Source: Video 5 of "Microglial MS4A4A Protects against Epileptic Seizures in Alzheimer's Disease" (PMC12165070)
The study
The authors delete Ms4a4a, an Alzheimer's-associated membrane protein gene, in mice and test what it does in microglia, the brain's resident phagocytes, including uptake of particles, metabolism and calcium signalling.

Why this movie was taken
It compares calcium signalling in cultured primary mouse microglia of two genotypes, wild type (left, WT) and Ms4a4a knockout (right, KO). Cells were loaded with Rhod-2 AM (taken to be the red signal; brighter when calcium rises). Baseline was recorded first and a stimulus was added during imaging. Videos 3 to 5 cover 6 µm beads and HiLyte Fluor 488-labelled amyloid β 1-42; from the order this one is probably amyloid β, but the file does not say, and no separate stimulus channel is evident in the first and last frames. The moment of addition is not stated. The printed clock runs from 0.000 to 1.442 min over 89 frames, about 1 s apart. There is a scale bar, but its length is not given.

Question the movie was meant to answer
Does the calcium signal change in WT and KO microglia during the recording, when, in which cells, and do the two genotypes differ?

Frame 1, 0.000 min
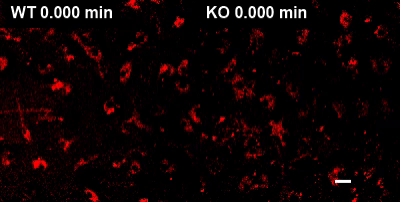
These are cultured microglia, the brain's resident phagocytes, either wild type or lacking the membrane protein Ms4a4a. A resting microglial cell keeps cytosolic calcium very low by pumping it out of the cell and into the endoplasmic reticulum. In other work, surface receptors that sense damage signals, particles or amyloid can release this store through phospholipase C and IP3, and plasma membrane channels then let in more calcium; mitochondria take up part of the rise. MS4A proteins span the membrane four times, and many have been linked to calcium transport (PMC11663944), so the experiment asks whether losing Ms4a4a alters calcium handling when something is added. What is added is not yet stated; the study's companion movies label amyloid β and beads separately, so it may be a different addition.

At clock zero the cells appear to be at baseline. In both genotypes Rhod-2 is patchy, forming granular crescents and rings around dark centres that are probably nuclei. Rhod-2 AM is positively charged and tends to collect in mitochondria, so this perinuclear pattern suggests that the signal includes mitochondrial as well as cytosolic calcium. Some WT cells extend thin processes, while many KO cells look fainter and more punctate. One frame cannot separate resting calcium from dye loading, cell thickness or focus, so each cell's later change matters more than its starting brightness.

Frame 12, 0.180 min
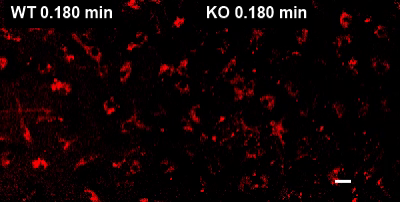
Microglia of both genotypes hold calcium near baseline through these first 11 seconds. In WT and KO cells alike, the Rhod-2 crescents and rings keep their shape, and no cell flashes or passes a wave to its neighbours, so pumping and leak appear balanced. KO cells stay within about 2% of their starting brightness. WT cells brighten by about 5%, but the areas between them brighten proportionally more, so this is probably a change in haze or lighting across the WT dish and not calcium. In other work, microglia are often quiet without a stimulus: cell bodies in brain slices averaged only about 0.04 transients per minute (PMC10791787). IP3-driven store release usually fills a cell within seconds, which sampling about once a second should catch.

This stretch is therefore probably baseline, although a stimulus that has been added but has not yet acted would look the same. The unchanged granular perinuclear pattern fits dye held in mitochondria, which could mask a small cytosolic rise. So far the genotypes differ only in their starting appearance, with KO cells often fainter and more punctate, and not in calcium dynamics.

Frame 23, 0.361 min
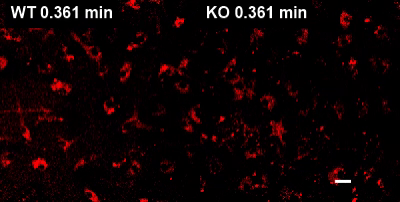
Microglia of both genotypes still hold calcium steady at about 22 seconds. The same WT crescents and process-bearing cells, and the same KO rings and puncta, keep their brightness, with only frame-to-frame flicker in the faintest KO cells. No cell shows a rise that lasts across several frames, and neighbours do not brighten together.

The lack of a steady decline suggests that dye bleaching or leakage is small so far, so a later change would be easier to attribute to calcium. Loss of Ms4a4a does not produce obvious spontaneous transients on this timescale, although resting calcium could still differ, because Rhod-2 brightness also depends on loading. Cell outlines and processes also stay in place, so there is no sign yet of contraction or a shift in focus. This is probably continued baseline; a stimulus that has not yet reached or engaged the cells remains possible.

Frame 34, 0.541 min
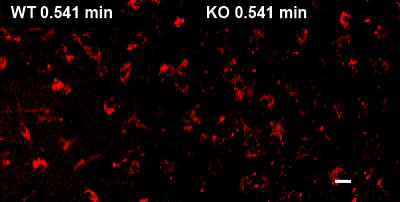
Calcium stays near baseline in both genotypes up to about 32 seconds, with no cell-filling rise and no spread between neighbours. WT microglia keep the same bright perinuclear crescents and dimmer processes. Their brightness slips by about 4% over this stretch, but the areas between the cells darken more, so this reflects the haze over the WT dish and not calcium leaving the cytosol.

Among the KO cells, a few near the far edge of the field look more like complete rings around their dark centres over the last few seconds, where just before they were fainter and more broken. The clearest ring dips by roughly a tenth and then returns to the brightness it had at the start, so this is recovery from a brief dip and not a rise in mitochondrial or perinuclear calcium. A slight focus change or noise in thin, weakly loaded cells would explain it.

If a stimulus is already present, it has not engaged a strong IP3-type response. So far there is no clear difference in calcium dynamics between the genotypes.

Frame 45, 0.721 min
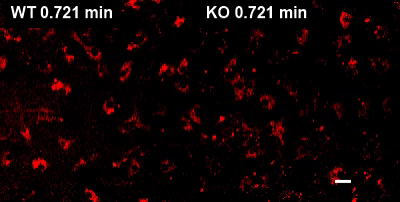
Microglia of both genotypes still hold calcium near baseline at about 43 seconds, halfway through the recording. The WT crescents, including the brightest perinuclear ones, keep their shape and intensity, and average cell brightness changes by about 1% or less in each genotype over these 11 seconds. A long thin process on one WT cell looks fainter at the end, but its cell body does not dim with it. A process this thin holds little dye, so noise or a slight focus shift explains the dimming better than a local fall in calcium.

The KO cells near the far edge do not brighten further: their rings break up and reappear between neighbouring frames around an unchanged average. That favours flicker or focus over calcium.

With no lasting rise in either genotype, the movie shows no sign yet of IP3-driven store release or strong calcium entry. The cells are probably still unstimulated, but a weak or slow response, or one hidden by dye in mitochondria, cannot be excluded.

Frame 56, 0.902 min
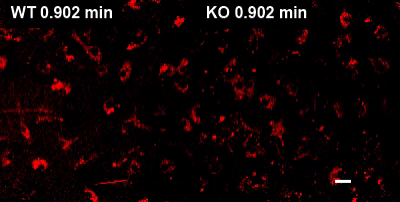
Microglia of both genotypes still hold calcium near baseline at about 54 seconds. The WT crescents and the KO rings and puncta keep their places and brightness apart from flicker. The thin WT process that had looked fainter is visible again, which supports noise or focus rather than a local fall in calcium.

In the 0.902 min frame alone, a thin, straight streak appears among the WT cells. It was absent a second earlier, follows no cell body or process, and is probably a fibre or particle crossing the scan. In the same frame the WT cells brighten by about 5%, but the areas between them brighten by about a quarter, and the KO cells do not change. A calcium rise should be confined to cells, so a disturbance of the dish or of the light reaching the detector is more likely. Debris and a general brightening together could mean that fluid is just being added to the WT dish, but neither proves it. Receptor engagement and store release would need to follow as a lasting rise within cells, which neither genotype yet shows.

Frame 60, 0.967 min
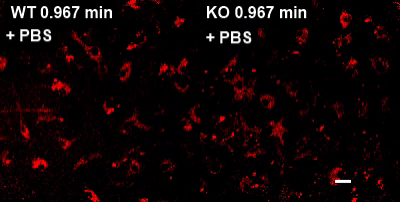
Microglia of both genotypes receive PBS by about 58 seconds, according to the label that now appears, and no cell shows a flash, a wave or a cell-filling calcium rise. Plain buffered saline makes this probably the vehicle control, and it makes the preceding quiet stretch baseline. About three seconds before the label, however, KO cells brighten by roughly 6 to 8% and WT cells are up by about 3 to 5%, with the dimmest parts of KO cells gaining most. This is the sharpest step in the KO cells so far, and it may mark the moment the fluid went in, with the label following slightly late.

PBS carries no ligand for phagocytic or amyloid receptors. In other work, however, even routine medium changes make cells release ATP (PMC5610203), which can raise microglial calcium through purinergic receptors, so a small, shared rise is possible. Against it, the areas between cells brighten proportionally more than the cells do, in both dishes at almost the same time, which fits stray light, haze or a slight focus change better. Rhod-2 at one wavelength cannot separate these. The WT streak was gone a second after it appeared, which supports drifting debris; the KO cells lost near the label are only covered by it.

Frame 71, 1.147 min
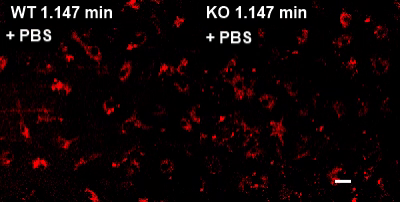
Microglia of both genotypes keep their calcium near baseline for about 11 seconds after the PBS label, with no cell-filling rise and no spread between neighbours. KO cells lose about half of the small brightening seen just before the label. WT cells dip about 3% below their earlier level within a few seconds and then recover. The areas between WT cells dip much more deeply at the same time, so this is not evidence that calcium was pumped out of the cytosol.

In other work, ATP acting on P2Y receptors raises microglial calcium within seconds through IP3, and P2X channels let calcium in as fast. The quiet therefore argues against a strong response to fluid shear or released ATP in either genotype, unless mixing is slow. In the study's companion amyloid β movie, most WT cells brighten strongly within about a second of the label and KO cells follow more slowly; nothing like that occurs here. Cell bodies stay in place, so the addition has not visibly detached them, although a slight focus change remains possible.

Losing Ms4a4a therefore does not make these cells visibly more reactive to the vehicle. How small a calcium rise the dye would report in these granular, weakly loaded cells remains unknown.

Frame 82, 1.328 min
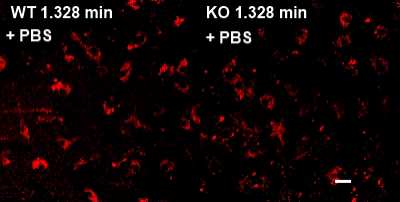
Microglia of both genotypes still hold calcium near baseline about 22 seconds after PBS. The bright WT crescents and the star-shaped and ring-like KO cells keep their shape, and no cell-filling rise appears or passes between neighbours. KO cells have settled back to their level before the small pre-label brightening. WT cells gain about 7% over this stretch, but the haze between them grows by about a third, so the gain probably comes from the haze and not from calcium entry. Continued quiet weakens the possibility that slow mixing merely delayed a response. It also argues against large calcium entry through store-operated channels, which in other work can sustain a signal after the endoplasmic reticulum empties.

The faintest KO rings, including one near the WT border, look weaker by the end, but they were already flickering and brighter neighbours hardly dim with them, so this is not evidence of falling calcium. Among the WT cells, the long process tapers from a spindle-shaped cell body and is part of that cell; the separate straight line that crosses it joins no cell body and could be a fibre or scan artefact.

Neither WT nor KO cells therefore show a visible vehicle response, although small changes could be missed.

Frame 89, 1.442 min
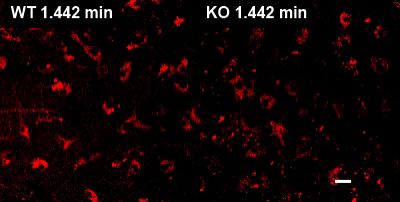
Microglia of both genotypes end the recording with calcium still near baseline, about 28 seconds after the PBS label appeared. The WT crescents and the KO rings and star-shaped cell keep their shape, and the faintest KO rings only flicker. KO cells finish about 2% below their level before PBS and WT cells about 9% above it. The WT gain is slow, matches the start of the movie, and comes with a much larger rise in the haze between cells, so it is not good evidence for calcium entry or a genotype difference. The WT and KO cells that seem to light up in the last frame were hidden by the PBS label; its disappearance uncovers them and does not show that PBS was washed out.

Over the whole movie, neither genotype shows a spreading or cell-filling calcium rise. Pumping and leak therefore appear to stay balanced, and adding vehicle does not visibly trigger strong store release or calcium entry. As a control, this suggests that the large rise in the companion amyloid β movie is not due to fluid addition alone. It does not show that WT and KO resting calcium are equal. Small, slow or mitochondria-masked changes remain possible, because no agonist tests these particular cells.

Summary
Microglia keep cytosolic calcium low by balancing leak against pumping out of the cell and into the endoplasmic reticulum. In other work, receptor activation can release that store through IP3, and plasma membrane channels admit more calcium. Rhod-2 reports calcium, but it also tends to collect in mitochondria, which fits the granular perinuclear crescents and rings seen here.

From 0.000 to about 0.88 min, WT and Ms4a4a KO microglia stayed near baseline. WT cells drifted by 5 to 10% together with the haze between them, and a few KO rings that seemed to strengthen around 0.54 min only returned to their starting level. At 0.902 min a streak, probably debris, crossed the WT cells for a single frame. Within the next two seconds both genotypes brightened slightly, KO cells by about 6 to 8%, but the areas between cells brightened proportionally more. The PBS label appeared at 0.967 min, so this is probably the vehicle control and the fluid may have gone in a few seconds before the label. KO cells then returned to baseline. WT cells dipped and rose again with their haze. Cells stayed in place, so calcium handling appeared undisturbed by the addition.

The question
Neither WT nor KO microglia show a cell-filling or spreading calcium rise before or after PBS, and no measured cell brightens by 30%. The genotypes do not visibly differ in their vehicle response. The small step at 0.90 to 0.95 min cannot be assigned to calcium. Comparing 0.869 min with 1.147 and 1.442 min shows this best: the same bright cells persist, and cells covered by the PBS label reappear when it goes. In the companion amyloid β movie, by contrast, WT cells brighten about 2.7-fold, most of it within about a second of the label, and KO cells about 1.7-fold and more slowly.

The movie answers the question partly. It excludes a large response within about 28 seconds of the label, but not small, later or mitochondria-masked changes. By itself it cannot show whether Ms4a4a alters responses to beads or amyloid β. The companion movie shows that the assay can report a rise, but its cells look filled with dye, so sensitivity in these granular cells is not established.

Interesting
First, many KO cells look fainter and more punctate than WT from the first frame, with about twice as many small bright spots. Losing Ms4a4a could alter mitochondrial organisation, dye-holding vesicles or resting calcium, but loading, cell health or focus could do the same. Confidence is low. Mitochondrial and lysosomal co-labels, a viability dye and ratiometric calcium imaging across replicate cultures would test this.

Second, Rhod-2 often forms one-sided crescents beside the probable nucleus, in both genotypes, and these persist throughout, whereas cells in the amyloid β movie look evenly filled. Mitochondria may cluster there, close to the endoplasmic reticulum, where they could buffer released calcium; dye may also have spread differently between dishes. The pattern is clear, but its cause is only moderately certain. A mitochondrial marker and separate cytosolic and mitochondrial calcium sensors would test it.

Third, neither genotype reacts strongly to PBS, although moving fluid can release ATP. Purinergic signalling may be weakly engaged, or the flow too gentle, and the brief brightening just before the label could hide a small response under an optical change. I am confident that no large response appears, but not why. A calcium-insensitive reference dye, graded flow followed by ATP, then ionomycin, would test responsiveness and dye range.

